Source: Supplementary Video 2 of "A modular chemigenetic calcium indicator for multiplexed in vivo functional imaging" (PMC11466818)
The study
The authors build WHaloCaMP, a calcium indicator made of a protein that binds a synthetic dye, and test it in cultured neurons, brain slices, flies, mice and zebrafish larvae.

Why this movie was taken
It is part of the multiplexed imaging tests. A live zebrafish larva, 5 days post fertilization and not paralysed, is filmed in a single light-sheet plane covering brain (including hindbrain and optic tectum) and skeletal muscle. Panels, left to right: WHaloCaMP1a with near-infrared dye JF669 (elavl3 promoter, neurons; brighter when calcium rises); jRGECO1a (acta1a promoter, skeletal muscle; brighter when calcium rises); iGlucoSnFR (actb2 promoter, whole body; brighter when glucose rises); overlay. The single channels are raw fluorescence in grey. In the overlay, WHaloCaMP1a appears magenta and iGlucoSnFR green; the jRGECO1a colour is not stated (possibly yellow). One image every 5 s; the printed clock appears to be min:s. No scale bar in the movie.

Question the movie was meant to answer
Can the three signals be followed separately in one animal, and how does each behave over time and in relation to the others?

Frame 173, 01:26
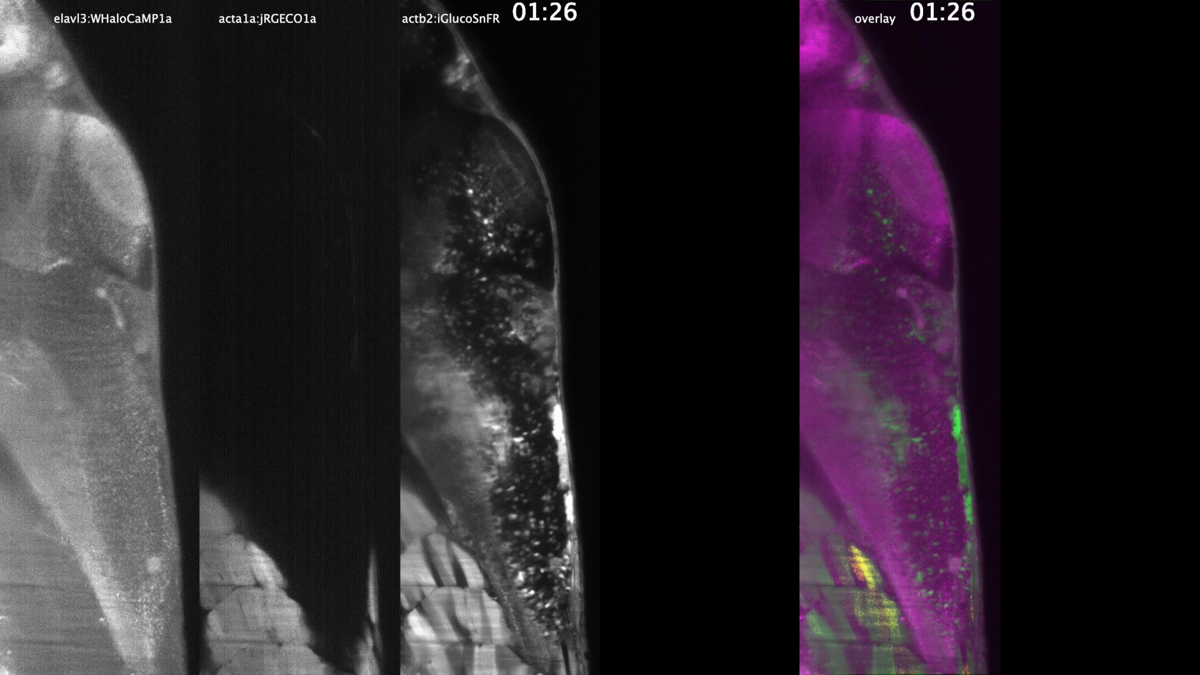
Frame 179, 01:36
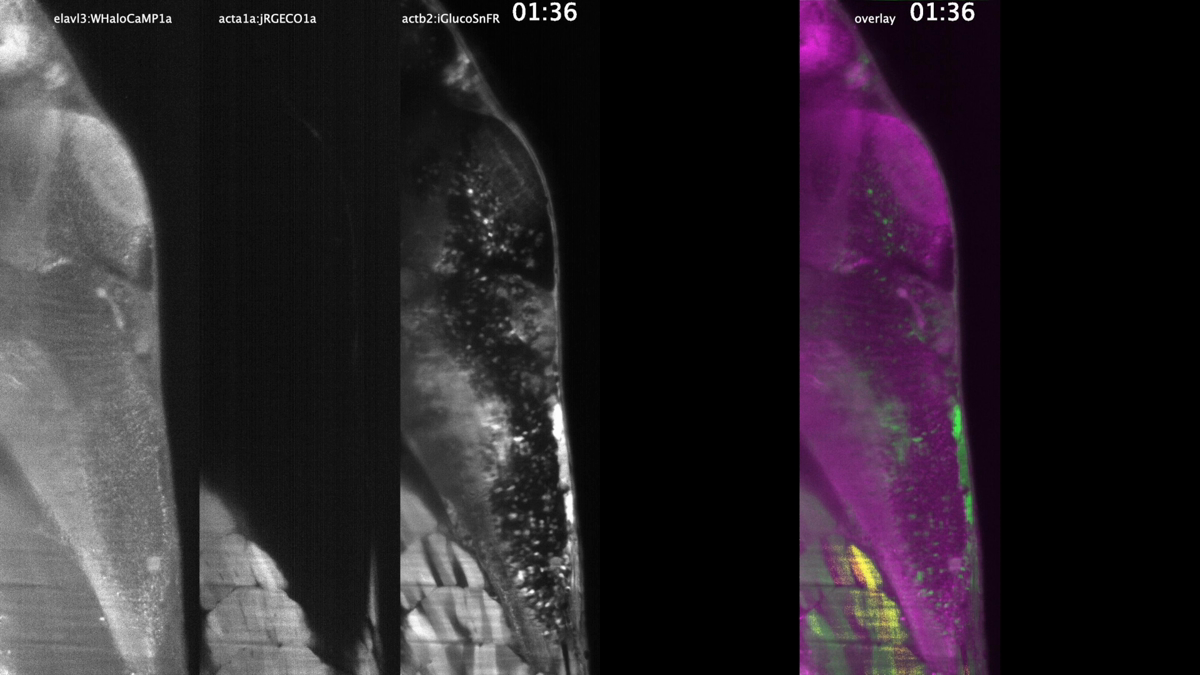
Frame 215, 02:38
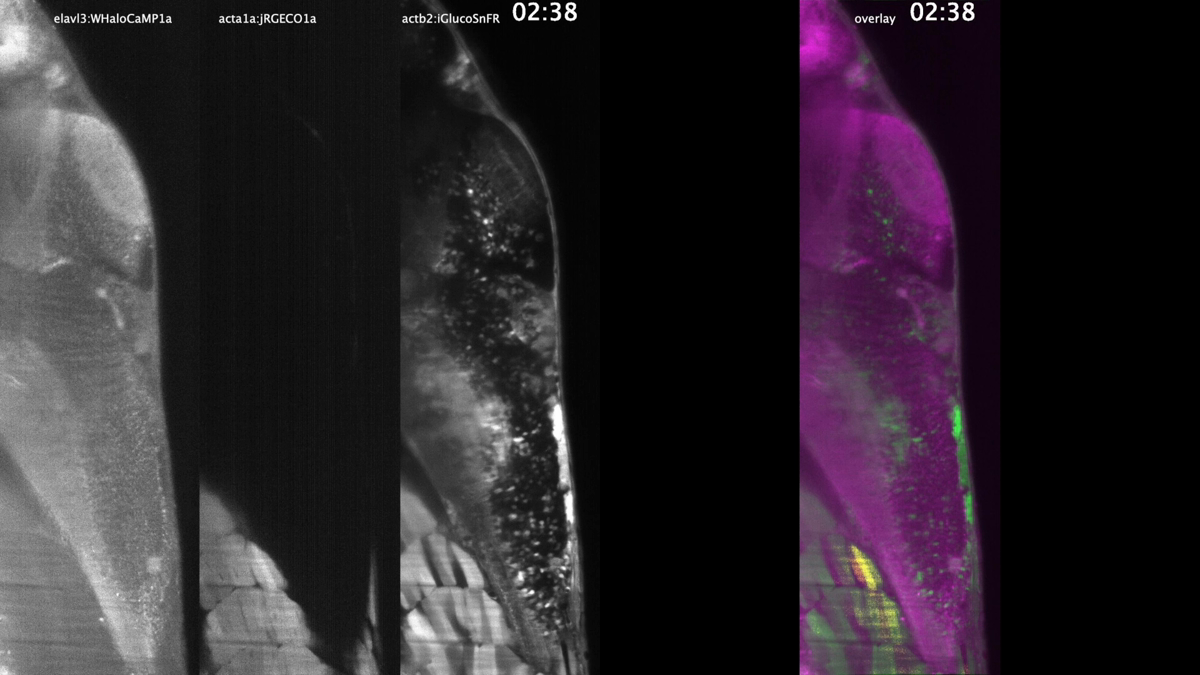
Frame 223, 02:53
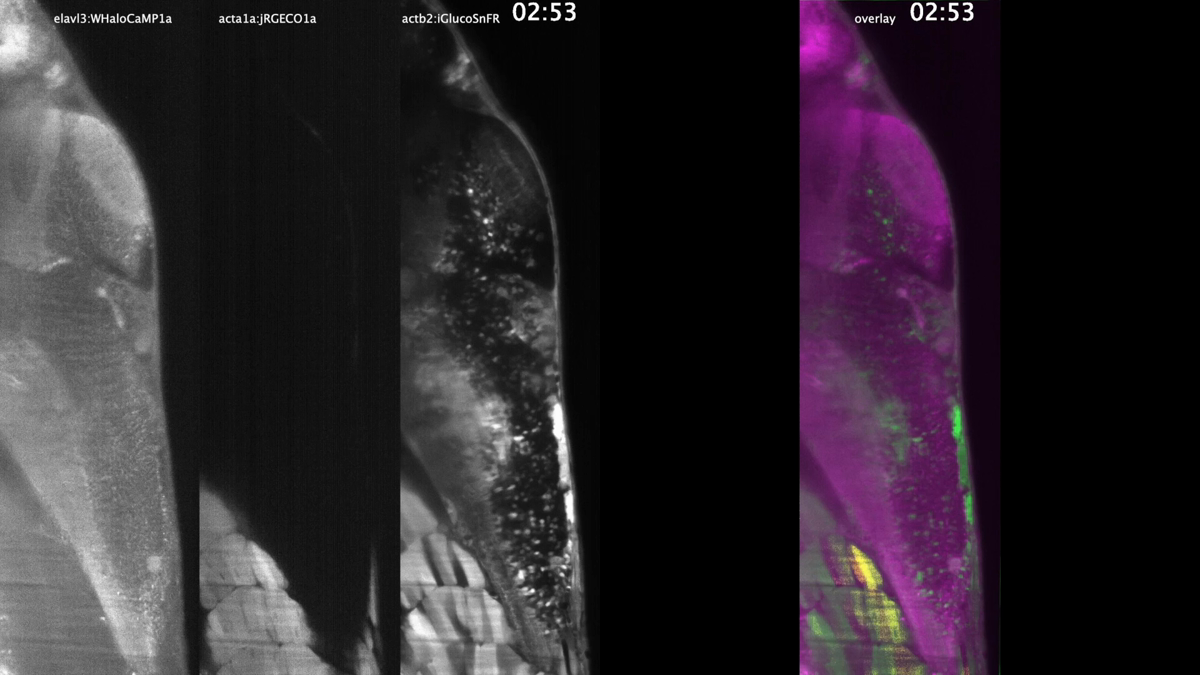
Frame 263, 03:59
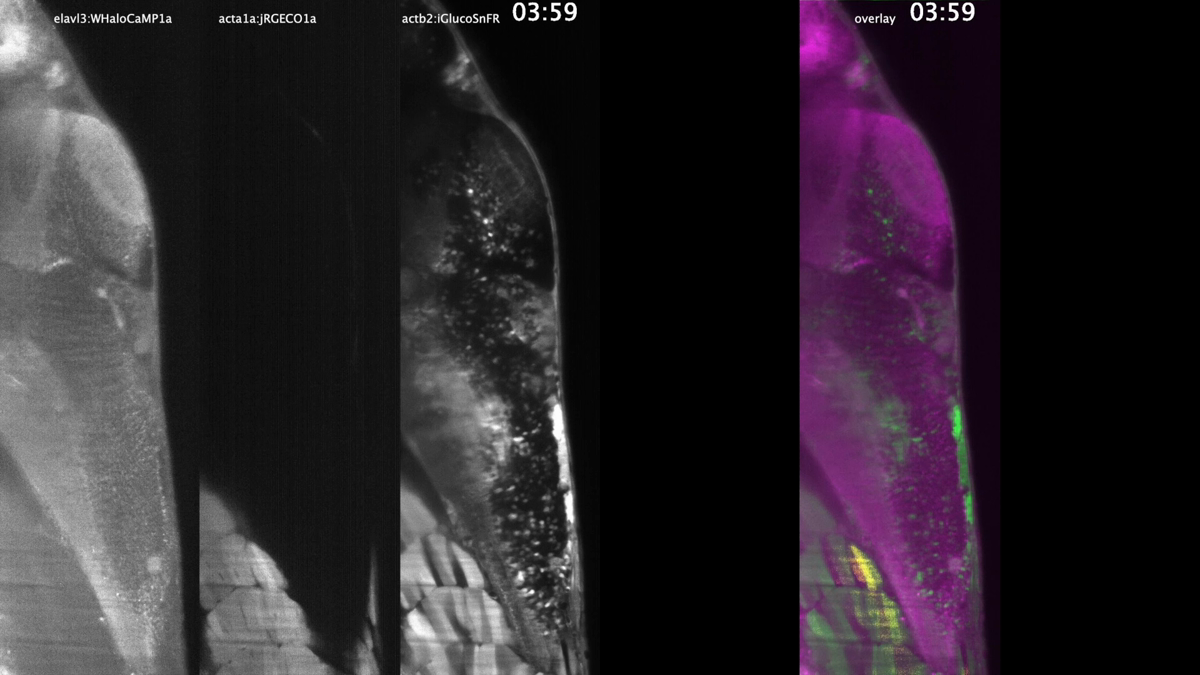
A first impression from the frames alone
Partial muscle activation precedes a whole-trunk effort by one image in two of three cases. Only three partial activations are recorded. At 01:26 the dorsal strip brightens alone and the first effort is seen at 01:31; at 12:04 selected fibre columns brighten and the full effort is seen at 12:09. The third, at 16:34, is not followed by an effort by 16:59. Efforts begin in only twelve of roughly 200 images, so two such pairings are unlikely by chance, though the sample is tiny. The larva may build motor drive over seconds, recruiting the most excitable motor neurons first, or make a small separate twitch before a struggle. At 12:04 no hindbrain rise is visible, so the early drive may be sparse or spinal, or may have started after the brain was exposed.

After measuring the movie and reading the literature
Small muscle twitches just before two fish struggles
In one zebrafish larva imaged every 5 seconds, two of three small local muscle activations were followed in the next image by a whole-trunk struggle, but different muscles led each time, ten of the twelve struggles showed no visible forerunner, and two cases are too few to rule out coincidence.

What cannot be tested comes first: this is one larva, no other movie shows muscle, and one image every 5 s cannot show how a local event leads into a struggle. The mechanism is untested.

The larva makes twelve whole-trunk efforts in about 17 minutes, and between them its muscle is quiet. A search of 137 quiet images found the three events the reader listed and no more. At 12:04 two fibre columns in neighbouring segments and a ventral band brighten by 17-38% while adjacent fibres stay at zero. At 01:26 the dorsal strip rises 68%, and at 16:34 26%, with the columns at zero. The columns are neither motion nor a blend of images. The strip events carry some motion, and the weaker one rests on a narrow region only. Two of the three are followed by a whole effort in the next image. The observation stands.

I then asked whether such events also follow efforts. In 48 post-effort images the trunk detector found none, although it recovered the 12:04 pattern, even at half strength, in all 48. This favours a real link. Against it, only 2 of 12 efforts have a forerunner. The pooled p is 0.01-0.02 under a rule chosen after looking, and taken apart by type the evidence is weak (columns 1 of 1, p 0.09; strip 1 of 2, p 0.17).

The timing needs correcting. Brain is exposed first and muscle about 2.5 s later. The next brain image after each forerunner already shows a raised hindbrain and a moving fish, so the lead is at most about 2.5 s. For the same reason the quiet hindbrain at 12:04 does not point to the spinal cord: 4 of 12 full efforts look the same.

Drive building over seconds, most excitable motor neurons first, is not what the two cases show. The leading muscles differ. At 01:26 the strip was brighter than in 8 of 12 effort-onset images and had largely faded when the trunk contracted. A small hindbrain rise at 01:21 would suit slow build-up, but an equal rise at frame 207 had no effort for four images, and none preceded 12:04. A brief partial start, about a second long, or a separate small twitch would both fit (inference).

The paper does not discuss this, though Fig. 4d seems to show one strip peak leading by about one image. Partial recruitment of fast muscle in weak movements is published for larvae of this age (PMC11697752). What is left as new is only the order in time, seen twice.

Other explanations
1. Unrelated twitches or separate strip contractions falling before efforts by chance, about 30%. For: three events, post-hoc rule, 16:34 strip event with no effort, p 0.09 and 0.17 when the two event types are taken apart; the strip also varies independently of the trunk. Against: pooled p 0.01-0.02, and 0 trunk-local events in 48 post-effort images.
2. Preparatory, size-ordered build-up over seconds, about 10%. For: a hindbrain rise of 1.6% (z 5.8) at 01:21, about 7.5 s before the strip image. Against: an equal rise at frame 207 came 4 images before the next effort, a weaker one (frame 459, z 3.0) 5 images before; before 12:04 the hindbrain is flat (+0.5%, z 1.7); muscle order differs between the two cases.
3. Motion or focus artefact, about 5%, only for the strip at 01:26 and 16:34. For: edge motion, box drift. Against: size of the 01:26 rise. It cannot explain discrete columns at 12:04.
4. Frame blending: excluded for 12:04.
The quiet hindbrain at 12:04 does not show spinal origin: brain was exposed about 2.5 s before muscle, and 4 of 12 full efforts (frames 219, 291, 341, 645) also have little or no same-image hindbrain rise.

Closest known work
Nearest: PMC11697752 (opened), Shimizu et al. 2025, calcium imaging in fast trunk muscle of 5 dpf larvae. Same: subsets of fast fibres active in weak movements, more in strong ones. Differs: compares separate movement types, order lateral to medial, and describes de-recruitment within swims; the passages I read contain no local activation before a spontaneous struggle. Left as new: only the time relation, local event then whole effort, seen twice.
PMC10006170 (opened passages): posterior hypaxial muscles contract without swimming in a postural reflex. Same: a local muscle group acting alone. Differs: vestibular stimulus, slow fibres, another muscle, no link to later efforts.
PMC5681248 (opened passages): single-fibre signals can dominate bioluminescence recordings; background only.
PMC8260785 (abstract only): activity ramping seconds before saccades; different behaviour.
PMC7347388 (abstract only): size-ordered recruitment in flies; related principle.

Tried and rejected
Search for further partial events: none in trunk interior of 137 quiet images or above 100 px in 48 post-effort images, with injected positives recovered 48 of 48. In the strip the next quiet values after the two strip events and 12:04 are z 3.3 (upper) and z 3.6 (lower).
Local brain maxima: the three partial images rank 4th, 20th and 123rd of 137; most top maxima lie at one recurrent tectal-area spot. No local brain forerunner.
Summation in leading fibres in the next effort: absent.
Motion before efforts: no consistent rise, apart from a slow change before frame 219.
Strip silent in some efforts: withdrawn as a strong claim. At frame 407 the upper strip ROI is -2% with trunk +14-17%, but the wider strip has a median of +6.5%, so part of it responded.
Hindbrain rises of 8.5-9.5% in the following image coincide with blur or displacement, so motion may add to their size.
Circular shifts (0 of 200) were not used: three events at fixed spacing are not independent.
Literature searches on swim-onset recruitment, isolated fibre twitches and pre-movement activity found no report of the sequence.

